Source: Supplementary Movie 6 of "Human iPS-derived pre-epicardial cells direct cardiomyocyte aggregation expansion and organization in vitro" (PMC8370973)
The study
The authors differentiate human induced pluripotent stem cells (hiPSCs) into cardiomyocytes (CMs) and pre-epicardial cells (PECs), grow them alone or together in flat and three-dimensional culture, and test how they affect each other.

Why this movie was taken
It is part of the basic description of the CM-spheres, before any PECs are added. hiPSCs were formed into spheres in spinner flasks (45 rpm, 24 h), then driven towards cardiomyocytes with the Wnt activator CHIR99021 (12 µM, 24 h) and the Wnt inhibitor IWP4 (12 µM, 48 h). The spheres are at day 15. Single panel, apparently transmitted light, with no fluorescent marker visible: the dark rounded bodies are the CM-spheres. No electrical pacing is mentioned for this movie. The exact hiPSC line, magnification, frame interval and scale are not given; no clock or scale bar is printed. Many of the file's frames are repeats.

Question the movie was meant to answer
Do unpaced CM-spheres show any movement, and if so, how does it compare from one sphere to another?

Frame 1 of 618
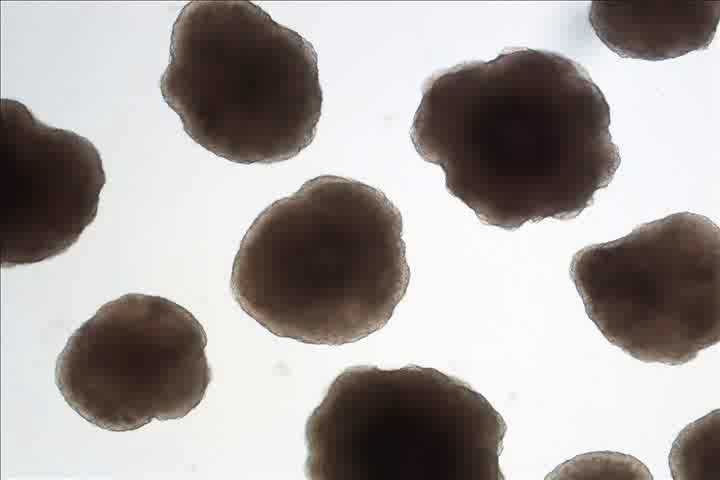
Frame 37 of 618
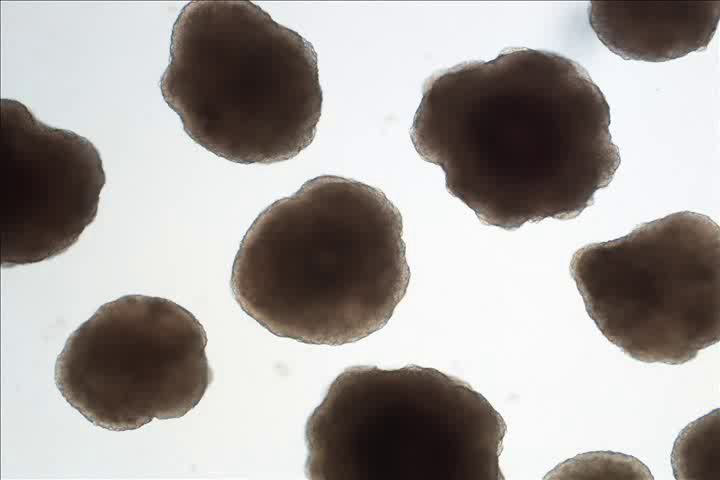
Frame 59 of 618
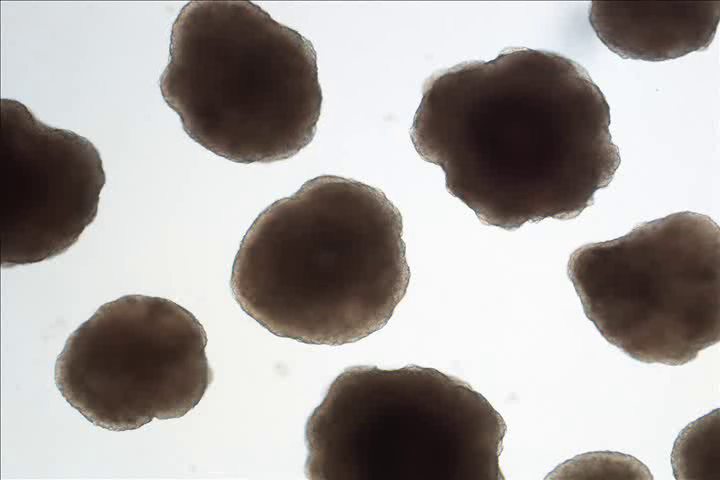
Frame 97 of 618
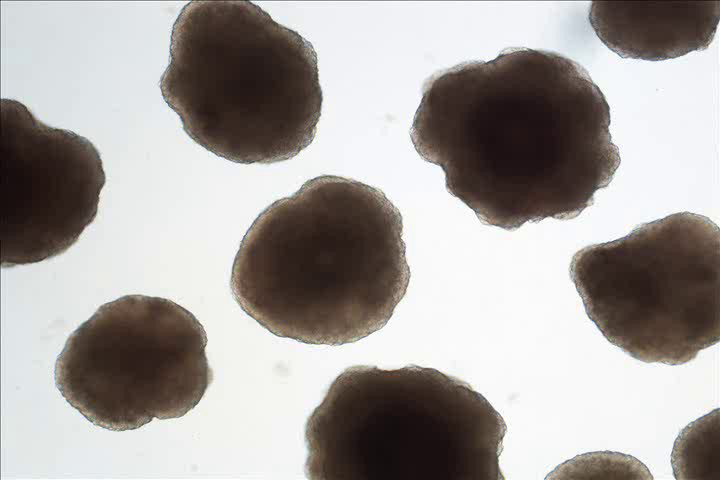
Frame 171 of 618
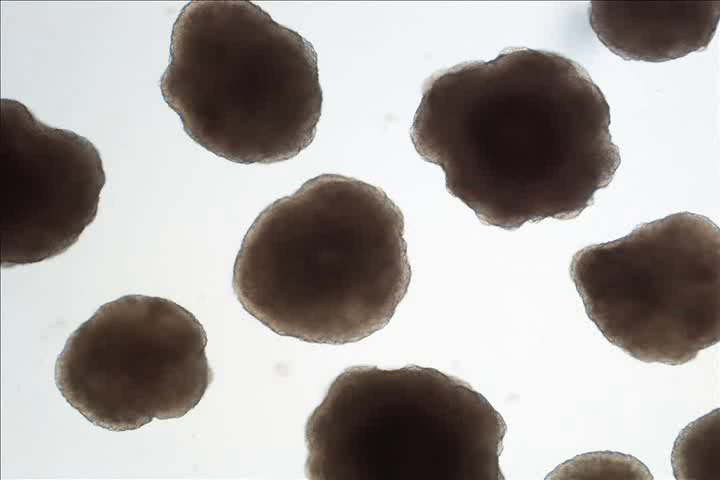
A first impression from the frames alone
Two spheres keep a fixed order: the lower-edge sphere starts each beat as the corner sphere relaxes, and both lengthen their interval together. Seen: the corner sphere finishes relaxing near frames 25, 277 and 565, and the lower-edge sphere starts near 23, 277-283 and 579. The corner intervals (about 252, then 288) and the lower-edge intervals (about 256, then 298) lengthen together, while the upper sphere stays at 182-184. Known: cardiac tissues in contact can couple electrically or mechanically. Inference: these two may be coupled out of view. The delay is unusual, because it is about as long as the leader's contraction, whereas a good gap-junction bridge should give a delay far shorter than a beat. A poorly conducting bridge, or stretch-triggered firing when the leader releases, would fit better. There are only three pairs of events, the first is seen only in part, and timing is coarse because the picture renews about every seventh frame.

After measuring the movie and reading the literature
Two neighbouring heart-cell balls beat in matching order
In one movie of separately beating heart-cell balls, one ball began each of its three recorded beats as its neighbour relaxed, but three beats are too few to tell real coupling from two similar slow rhythms that happen to match.

The test that would settle this, many more beats in a wider field, cannot be run on this movie, so the cause is untested. What is seen is timing in one pair of spheres over three beats.

Eight CM-spheres in the field beat and two do not; seven of the eight beat repeatedly. The reader chose two that are cut off at the lower right. The corner sphere is half relaxed at frames 17, 277 and 565. The lower-edge sphere first moves by 23, 277-283 and 577-579, with a small inward pull and then a larger bulge in each of its three beats. Its intervals are 260 and 296 frames, the corner's 260 and 288. The upper sphere stays at 182-184, so dropped frames cannot explain the shared lengthening.

The order holds in 3 of 3 beats, but the lag is not strictly fixed. It is 6, 0-6 and 12-14 frames to first movement and 20, 20 and 28 to half-peak; one threshold gives a rising 8, 14, 20. Pictures renew only every six frames, so this may be coarse timing or slow drift. 'As the corner relaxes' is safe; 'after it has relaxed' is not.

Two matching intervals are weak evidence for coupling. This is 1 of 21 pairs, chosen after looking; simulated independent spheres gave some equally good pair in 16-50% of runs. For a single pair named beforehand, chance would usually be 0.5-5%, so coupling remains possible.

No link is seen. About 20 pixels of clear background separate the spheres at the last usable rows, and extending their outlines below the field was too inaccurate to use. During the corner's contraction the lower-edge sphere shifts by at most about 0.02 pixel. The top edge's 0.018 exceeds its own rest noise, but is tiny beside its beats of up to 3 pixels.

The lag, 10-15% of the cycle, exceeds that in tissue known to be coupled. In Movie 7, parts of one joined aggregate differ by 3% in 6 of 6 beats; the authors plot 0.08 s. Delays across fused spheroids are about 6 to 102 ms.

The paper calls these spheres independent; I found no per-sphere rhythms in the passages searched or in Supplementary Figs 4-7 and Fig. 7. The nearest opened paper shows non-touching spheroids synchronising only under a shared plate.

Commitment: observation confirmed; chance match about 65%, hidden electrical coupling 25%, mechanical 5%, artefact under 5%.

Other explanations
1. Electrical coupling through a poor bridge or hidden third sphere below the field (about 25%). For: matched intervals, adjacency, Cx43 in CM-spheres, PEC- and CM-spheres joining in static culture. Circle fits put the outlines about 12 px apart out of view, but extrapolation error is SD 49 px, so contact is neither shown nor excluded. Against: lag 10-15% of the cycle against 3% in Movie 7 (0.08 s in the source figure); fused CM spheroids about 6 ms, a fibroblast spheroid about 102 ms. Seconds cannot be given here because the frame interval is unknown.
2. Stretch- or release-triggered firing (about 5%). For: the follower starts on release in 3 of 3; spheroids can couple through a shared plate. Against: almost no displacement of the follower during the leader's contraction, though compression could hide very small shifts; uncompressed pairs in that paper beat independently.
3. Frame drops, drift or compression (under 5%). Against: other spheres keep other intervals; the lower-edge beats are tens of times the rest noise.

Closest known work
Nearest: PMC8313529 (passages opened): a pair of hiPSC-CM/fibroblast spheroids not in direct contact beats independently uncompressed and synchronises when a movable plate compresses both. Same: nearby non-touching spheroids. Differs: imposed mechanical link, many beats.
PMC5929561 (passages opened): fused spheroids, delay 5.9 ms across a CM spheroid, 102 ms across a fibroblast spheroid. Differs: proven fusion.
PMC3123623 (passages opened): cardiomyocytes joined by fibroblasts synchronise with delays up to 11 ms; uncorrelated when unconnected.
PMC8178324 (passages opened): beat intervals vary within and between clusters.
PMC12900431 (not opened, abstract): phase resetting of hiPSC-CM spheroids by optogenetic pulses.
Left as new: only the possible long-lag locking of one free pair, resting on three beats.

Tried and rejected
Mechanical push by the corner sphere: shift at most about 0.02 px. Meeting of outlines below the field: cap extrapolation fails on fully visible spheres (SD 49 px), discarded. Upper-right dark sphere seeming to beat with the top-right one: neighbour leaking into the box; its edges show no beat. Reverse order (lower edge leads): lags 224-226 and 254-260, less regular. Sweep of edge, deviation and level: order holds in most settings, but the left edge crosses a low threshold early in beat 1 (frame 9, start-of-file settling) and near-complete (90%) corner relaxation comes only at 37, 301 and 589, after the lower-edge sphere has begun; the script stopped at its second brightness level, so the third was not tested. Lag search also returned corner before left-low (28, 48 frames, two events), so loose ordering arises easily. First Movie 7 onsets were spoiled by white flash frames; repeated without them.

